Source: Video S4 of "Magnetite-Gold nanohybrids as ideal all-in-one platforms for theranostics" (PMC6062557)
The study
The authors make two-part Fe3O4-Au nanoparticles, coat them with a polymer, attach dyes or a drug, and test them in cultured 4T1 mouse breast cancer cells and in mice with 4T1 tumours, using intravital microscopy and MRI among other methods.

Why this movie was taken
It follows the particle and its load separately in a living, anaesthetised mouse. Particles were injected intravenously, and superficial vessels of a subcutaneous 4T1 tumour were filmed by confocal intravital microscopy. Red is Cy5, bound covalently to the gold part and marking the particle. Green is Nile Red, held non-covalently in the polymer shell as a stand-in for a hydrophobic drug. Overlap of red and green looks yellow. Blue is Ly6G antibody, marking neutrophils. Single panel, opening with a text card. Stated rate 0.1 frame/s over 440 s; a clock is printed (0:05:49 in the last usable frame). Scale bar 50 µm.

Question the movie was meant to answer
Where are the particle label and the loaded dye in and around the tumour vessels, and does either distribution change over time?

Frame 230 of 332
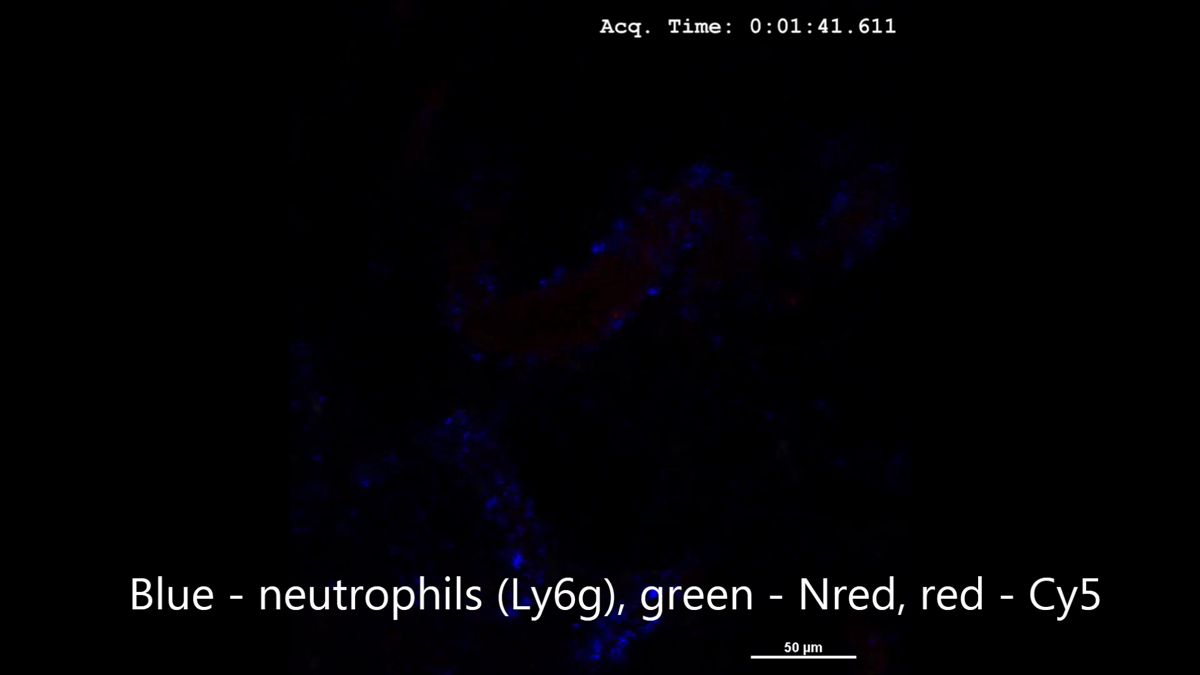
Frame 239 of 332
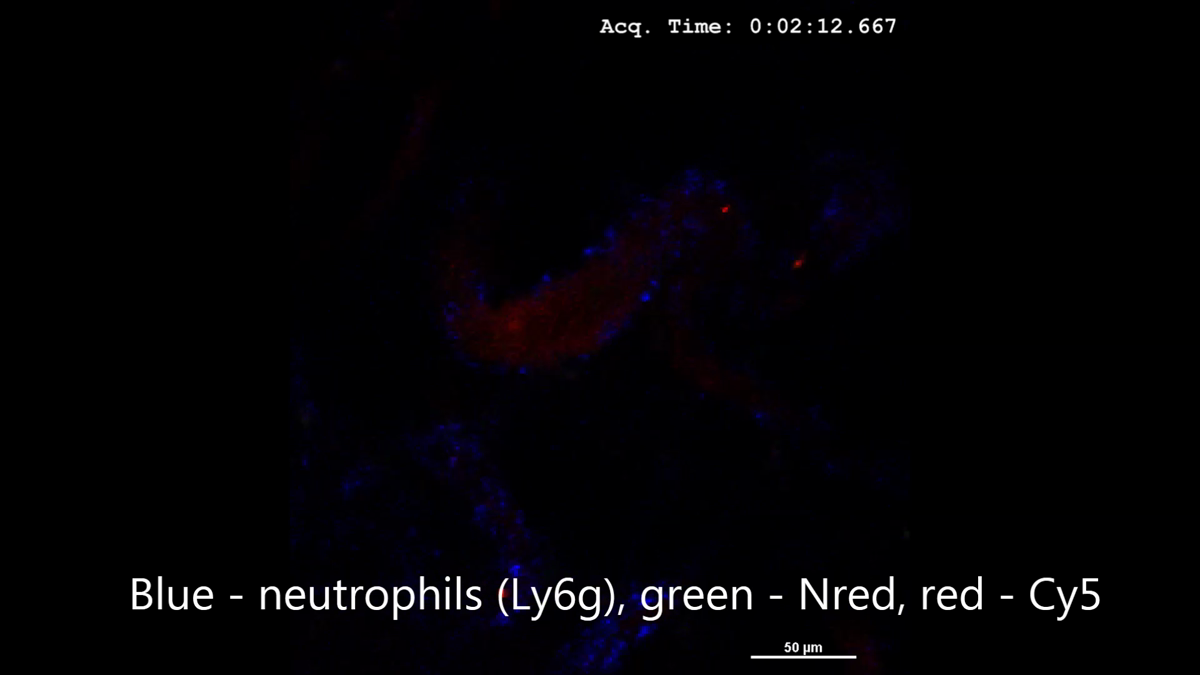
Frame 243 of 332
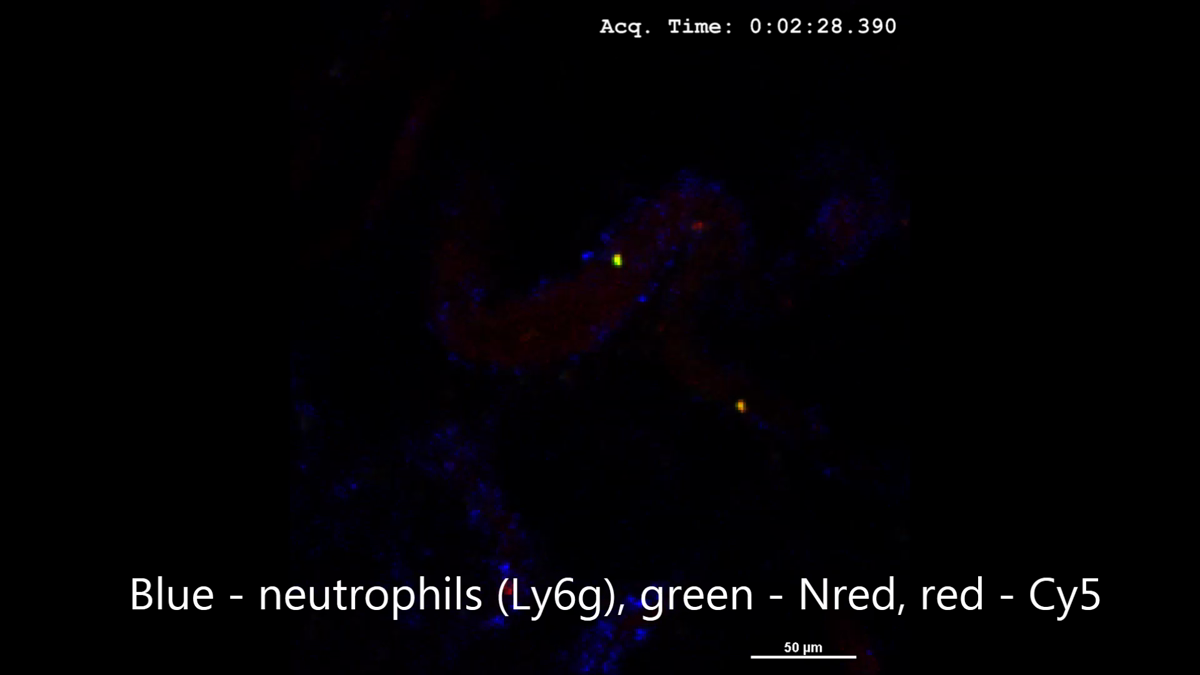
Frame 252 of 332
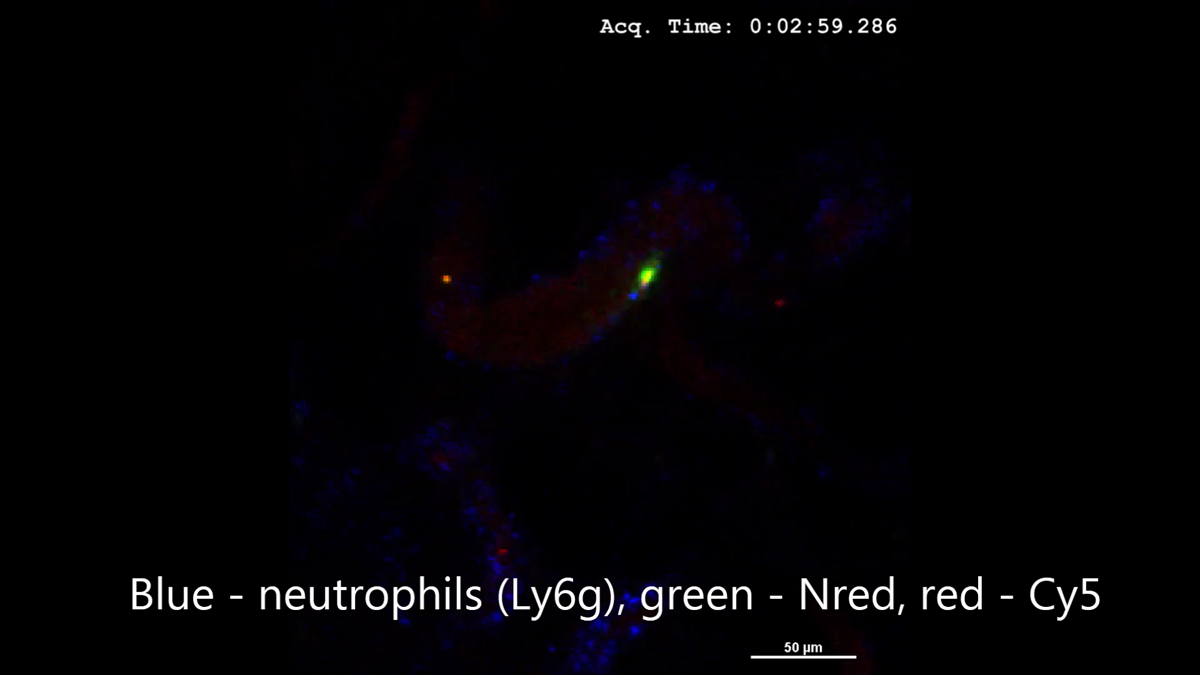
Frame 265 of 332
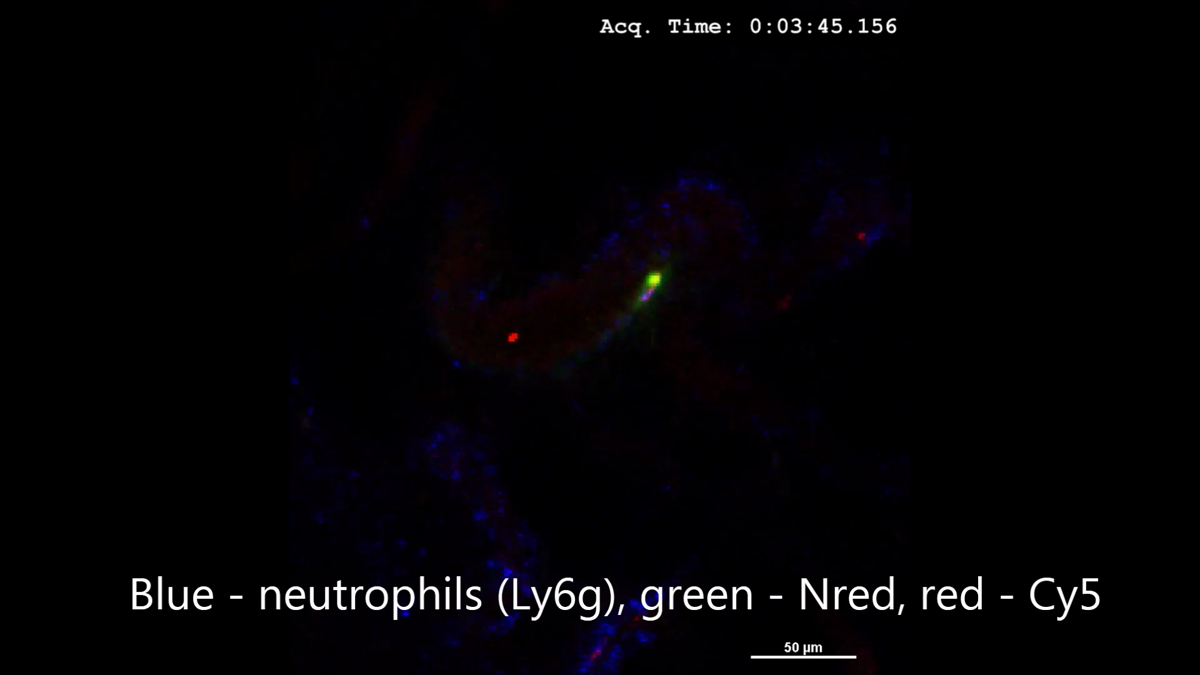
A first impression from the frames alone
The dispersed Cy5 pool circulates without visible Nile Red, which shows mainly in clusters. Seen: Cy5 fills the lumen from 1:42 onward without comparable Nile Red, while compact clusters from 2:28 carry strong Nile Red. Inference: dispersed particles may lose their dye to plasma soon after injection, while aggregates protect the load in their interior. Aggregation, usually counted as a failure of colloidal stability, could then be what carries drug to the tumour. Alternatives are a Nile Red detection limit, unequal channel gains, or free Cy5 in plasma.

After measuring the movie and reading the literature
Blood carries particle label; dye shows in clusters
In mouse tumour vessels the particle label fills the blood while the loaded dye is seen only in some bright clumps, as the authors already report and put down to the dye being dimmer; many clumps, including some of the brightest, also show almost no dye.

The decisive test, measuring both dyes in sized blood fractions or calibrating them in plasma, cannot be done from these movies, so the cause of what follows is untested.

When the particles reach the tumour vessel, the Cy5 that marks them fills the blood evenly. The Nile Red that stands in for a drug does not. Before any cluster lodges, Cy5 in the main vessel rises by 6 to 17 display levels and green by at most 0.3. Video S3, with the same particle, repeats this: Cy5 goes from about 4 to 28-30 with no rise in green. That is 2 of 2 movies with Nile Red.

It is also printed. The paper says Cy5 is bright enough to show single particles, Nile Red is weaker, and so only aggregates are double positive; Fig. 7a shows it by channel.

The authors' explanation may be enough for the blood. Green is clipped to black, so an offset could hide a weak signal, and dye-positive spots are on average brighter in Cy5. On the other side, at the dye ratio of the yellow clusters the blood should show about 7-18 green levels in S4 and 12-31 in S3, and a rise of about 2.5 was visible in S4 once a lodged cluster shed dye. Real loss or quenching is plausible, not shown.

The reader's wording on clusters needs narrowing. In S4, 23 of 36 detections (about 21 of 31 spots by position) have little Nile Red, and 13 (about 10 spots) have much. Most dye-poor spots are dim in Cy5, but not all: at Cy5 of 60 or more the S4 split is 5 poor and 9 rich, and in S3 at 90 or more it is 20 poor, 14 rich and 1 between. These are detections, not independent clusters, and red-only spots might be labelled cells. Bleed-through does not explain the yellow spots (Fig. S13), and compact green-only spots, expected from motion between channel scans, were not found.

So clusters in these two movies are unequally loaded, which weakens protection by aggregation as a rule. The single lodged cluster lost about 97% of its Nile Red between 3:14 and 4:47, but also about two thirds of its Cy5, so it is weak evidence on dye loss alone.

Rapid escape of Nile Red from carriers is stated in earlier work (PMC4968657), and larger droplets keeping cargo better has a precedent (PMC12020413). What remains new is small: the ratios, and the unequal loading, which I did not find discussed in the source.

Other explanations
1. Aggregates protect load, dispersed particles lose it to plasma. For: lumen deficit larger than simple scaling; Nile Red is stated to leave nanoemulsions rapidly in biological media (PMC4968657); brighter spots are more often dye-positive. Against: 20 of 35 bright S3 detections are nearly dye-free; the one lodged cluster lost about 97% of its Nile Red in about 1.5 min, although two thirds of its Cy5 went too, so fragmentation or focus drift may contribute. About 20%; needs sized blood fractions.
2. Nile Red-rich clusters are a loading by-product (dye/DSPE-PEG aggregates carrying particles). For: widely different ratios at similar Cy5. Against: no free dye in supernatants after washing, which does not exclude dye that sediments with aggregates. About 30%; untested.
3. Red-only clusters formed from particles already stripped of dye, or are labelled cells. No time trend supports or excludes it: green-positive in S3 5/24, 6/19, 3/9, 2/14. About 30%; untested.
4. Cy5 self-quenching or red clipping inflates the ratio of bright clusters. Would shrink the predicted lumen green and so favours the authors' account; it does not explain bright spots without dye. Contributes.
5. Spots moving between channel scans. Should also give compact green-only spots; none found. Unlikely.
6. Cy5 bleed into green. Not the cause of yellow: bright Cy5 spots with ratio 0.01-0.15 exist, and NP-Cy5 gives no RFP/GFP signal in vitro (Fig. S13).
7. Free Cy5 in plasma. Cannot be excluded from images.

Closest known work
Nearest: PMC6062557, the source (opened): same observation with a detection-limit explanation. Left as new: only the measured ratios and the spread in Nile Red among clusters of similar Cy5.
PMC4968657 (opened, passages): tightly held cyanines stay in nanoemulsions, 93% integrity in blood at 6 h, and it states that Nile Red is rapidly released in biological media; different carrier, no aggregates.
PMC12020413 (opened, passages): intravital FRET, 80 nm droplets intact over 2 h, 20% of 30 nm droplets degraded; larger carriers keep cargo better, but by design, not by aggregation.
PMC4355425 (opened, passages): Nile Red passes from particles to cells on contact and into serum-containing medium; in vitro.
PMC10674452 (opened, passages): Cy5-PLGA clusters and liposome leakages in 4T1 tumours by intravital microscopy; no separately labelled cargo in the passages read.
PMC8924869 (opened, passages): FCS in blood measures carrier size, concentration and loading, a suitable kind of test.

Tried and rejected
Bounding the green clip level from the blurred edges of yellow spots: rejected, because video blur probably acts after clipping. First S3 run failed (frame-change threshold), redone. First S4 spot count split the lodged cluster into many peaks, redone. A looser S3 count included weak spots and neutrophil edges, replaced by the stricter one. No clear trend in the dye-positive share over 30 min in S3. A clean two-class split was dropped as a general claim: S3 has 4 intermediate detections and Cy5 brightness differs between groups. Searches in checks gave nothing closer.

